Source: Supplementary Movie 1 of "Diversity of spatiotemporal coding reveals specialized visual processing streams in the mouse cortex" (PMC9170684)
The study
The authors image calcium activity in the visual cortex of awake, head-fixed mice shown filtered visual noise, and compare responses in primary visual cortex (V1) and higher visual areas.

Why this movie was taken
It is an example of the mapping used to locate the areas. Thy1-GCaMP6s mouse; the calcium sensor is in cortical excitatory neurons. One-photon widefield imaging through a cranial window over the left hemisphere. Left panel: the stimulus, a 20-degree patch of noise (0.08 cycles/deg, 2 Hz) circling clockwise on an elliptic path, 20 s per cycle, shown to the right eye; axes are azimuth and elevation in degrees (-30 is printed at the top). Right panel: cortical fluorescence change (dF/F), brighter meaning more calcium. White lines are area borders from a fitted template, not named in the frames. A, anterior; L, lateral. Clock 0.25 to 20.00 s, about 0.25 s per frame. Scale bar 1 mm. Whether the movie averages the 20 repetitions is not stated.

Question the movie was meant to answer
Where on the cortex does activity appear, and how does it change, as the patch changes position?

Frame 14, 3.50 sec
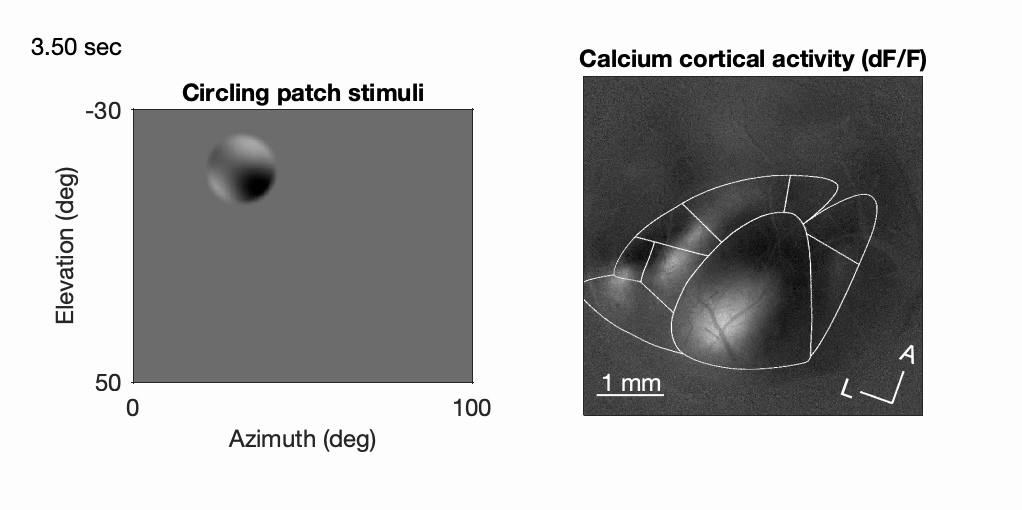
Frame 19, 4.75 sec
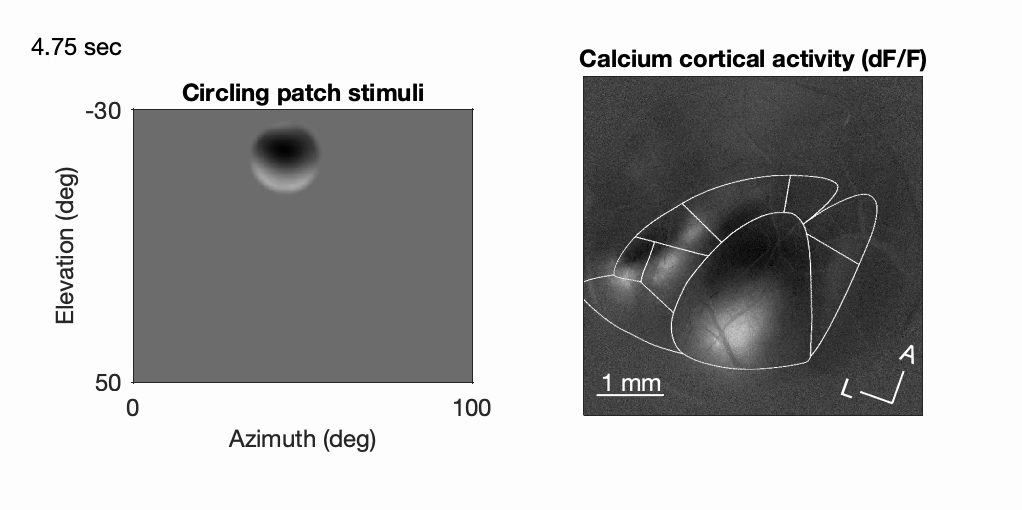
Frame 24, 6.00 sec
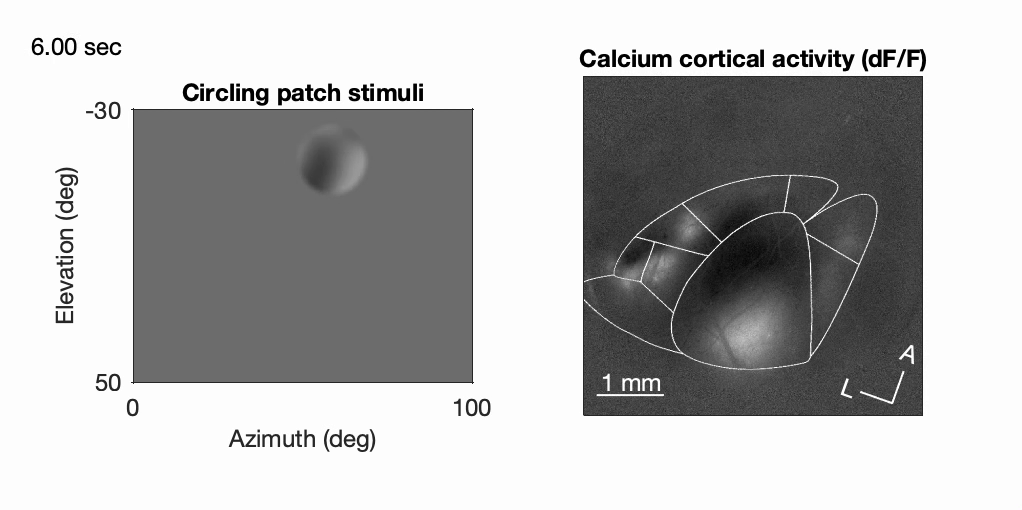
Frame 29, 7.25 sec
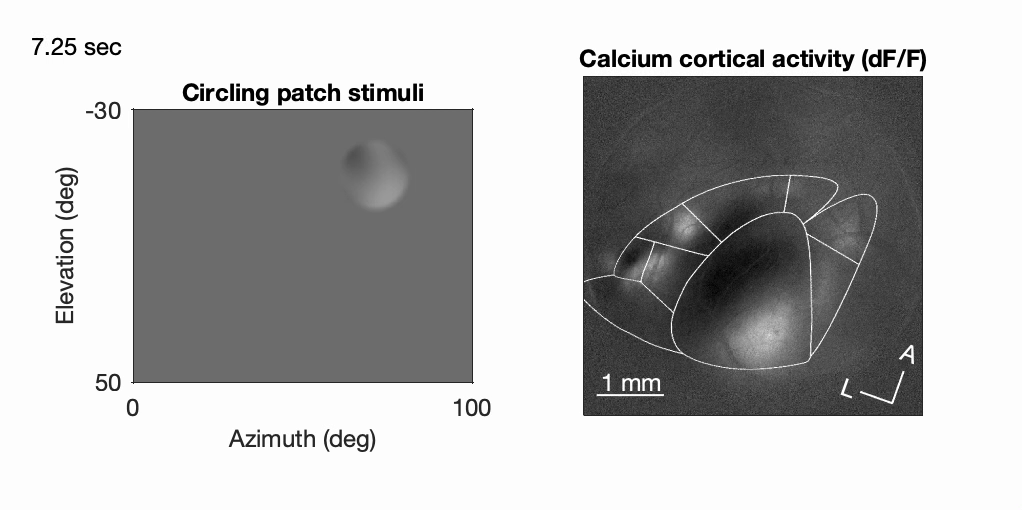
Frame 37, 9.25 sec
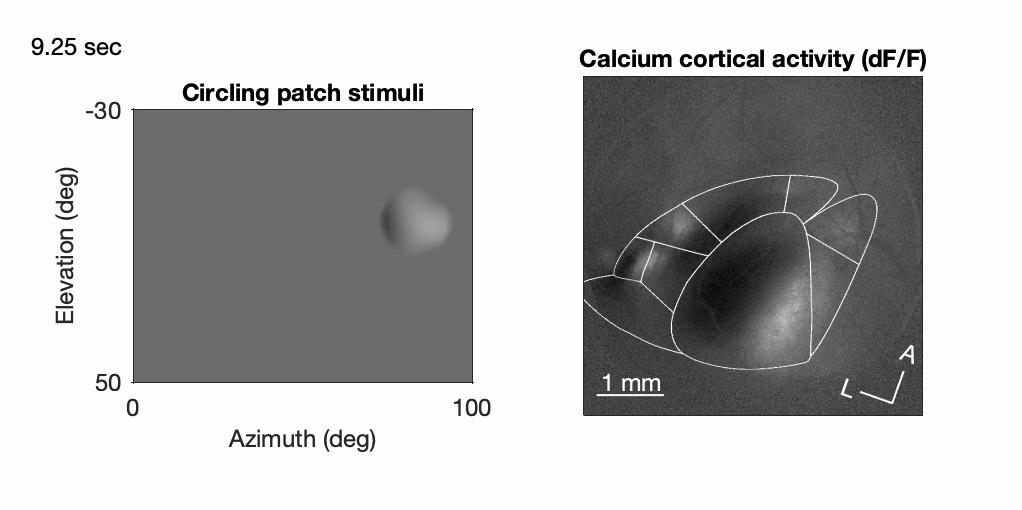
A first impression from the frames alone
LI appears to hold a complete miniature visual-field circuit with the same orientation as V1. Seen: activity circles inside this roughly half-millimetre area. It is posterior at about 2.5-6 s (upper patch), on the LM border at about 7-11 s (temporal), anterior near AL at about 12-15 s (lower temporal), and lateral at about 16-19 s (lower nasal). The opposite part of LI is dark each time. V1 shows the same order: upper posterior, temporal medial, lower anterior, nasal lateral. The notes describe pieces of this but not the closed loop. Inference: LI carries a compressed, non-mirror map covering most of the ellipse, despite its small size. Established: opposite field sign to LM is expected, but small lateral areas are often thought to cover only part of the field.

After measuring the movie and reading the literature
Tiny visual area LI circles like V1
In the one mouse filmed, activity runs a full loop inside the small lateral area LI in the same direction as in primary visual cortex; only the lower-field half of the loop is clearly LI's own, how much of the visual field LI covers cannot be read from it, and the source paper already plots the map and states the rule for all areas.

The first reader saw activity circling inside the small lateral area LI, in the same order as in primary visual cortex, and proposed a compressed map covering most of the stimulus path.

The circling is real in this one movie of one mouse. LI contains a single stable point around which peak time runs through the whole cycle. All eight rings from 0.06 to 0.27 mm turn exactly once, with V1's sign; those up to 0.18 mm lie wholly inside LI. The order matches V1 at 0.95-0.96 after a 15-20 degree rotation; its mirror image reaches 0.19 at most. Even and odd frames agree, and no random ring elsewhere comes near its strength.

Several things count against reading this as a separate, complete map. The dark zone opposite the spot is built in, because each pixel is shown relative to its own cycle mean. Winding alone is weak: a smooth fill or blur of the surroundings also winds. Blur explains most of the half of the loop peaking at 0-10 s, leaving 14-22%; there the hot spots sit on the POR and LM borders. It fails for the half peaking at 10-20 s, leaving 63-73%, where LI has its own interior peaks. It would also need a gain of about five, which passive spill cannot supply. So the lower and lower-nasal half is LI's own (about 90%); that the whole loop is LI's is likely (about 75%), since mirror reversals at borders also produce shared hot spots. In the supplement, two of three other mice show no clear LI loop.

'Covering most of the ellipse' is not shown. Simulated receptive fields confined to five degrees around the ellipse centre wind as fully as a forty-degree spread. The loop says only that LI's represented zone surrounds that centre. A published widefield study placed LI in the upper field at 30-40 degrees azimuth, and found no higher area with a full hemifield. Receptive-field mapping would be needed to compare; it cannot be run here, and neither can the reverse direction or whether cells or axons carry the signal.

None of this is new. The Methods state that each area has a near-complete representation giving pinwheel-like phase maps, the movie legend says the spot circles in each area, and Fig. 1b and Supplementary Fig. 1 plot it. The only other movie shows stimuli.

A leftover: LM and AL give no closed loop here, but other mice look different, so it is only a weak lead.

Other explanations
1. Whole loop is blur from AL, LM and POR. About 10%. For: both the smooth fill and blurred surroundings at sigma 4-8 px wind inside LI, so winding alone is weak evidence. Against: unexplained power, implausible gain, interior maxima.
2. Mixed: the lower and lower-nasal half is LI, the upper and temporal half is LM and POR spill or a misplaced template. About 15%. For: a check by phase; peaks on the borders; template-fitted borders. Against: rings up to 12 px lie wholly inside LI and wind, and a border reversal predicts shared hot spots.
3. Noise or display artefact. Under 1%.
4. Slow blood-flow signal or calcium lag: can shift phases together, not create winding (established reasoning); may contribute to the 1-2 s LI-V1 differences.

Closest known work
PMC9170684 (source, opened): same claim for every area and the same map plotted. Nearest result; nothing essential is left as new.
PMC5218535 (Zhuang 2017, opened): widefield GCaMP maps; LI found in at least 12 of 14 mice and called a negative field-sign patch (that V1 shares this sign is standard knowledge, not read there). Same: LI's handedness. Differs: LI 'represented the upper visual field at ~30-40 deg azimuth', no higher area had a complete hemifield, though LI, AL and AM overlapped at V1's centre of coverage. The movie's lower-field LI spot does not match a purely upper-field LI, but azimuth/altitude coverage and winding are different measures.
PMC7888605 (not opened; abstract): areas contain complete or partial maps.
PMC8242089 (not opened; abstract): population receptive-field mapping including LM and AL.
Garrett 2014, id recalled from memory, was not available.

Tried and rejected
Winding as proof of an independent map: rejected. Winding as a measure of coverage: rejected by simulation. Darkness opposite the spot as suppression: rejected, cycle-mean reference. Scale-bar readings in checks were corrupted by crop or margin; a check's profile is used. Tracking the patch in the left panel failed, so peak times are not converted to degrees. The POR label in a check leaked into the background and was not used.

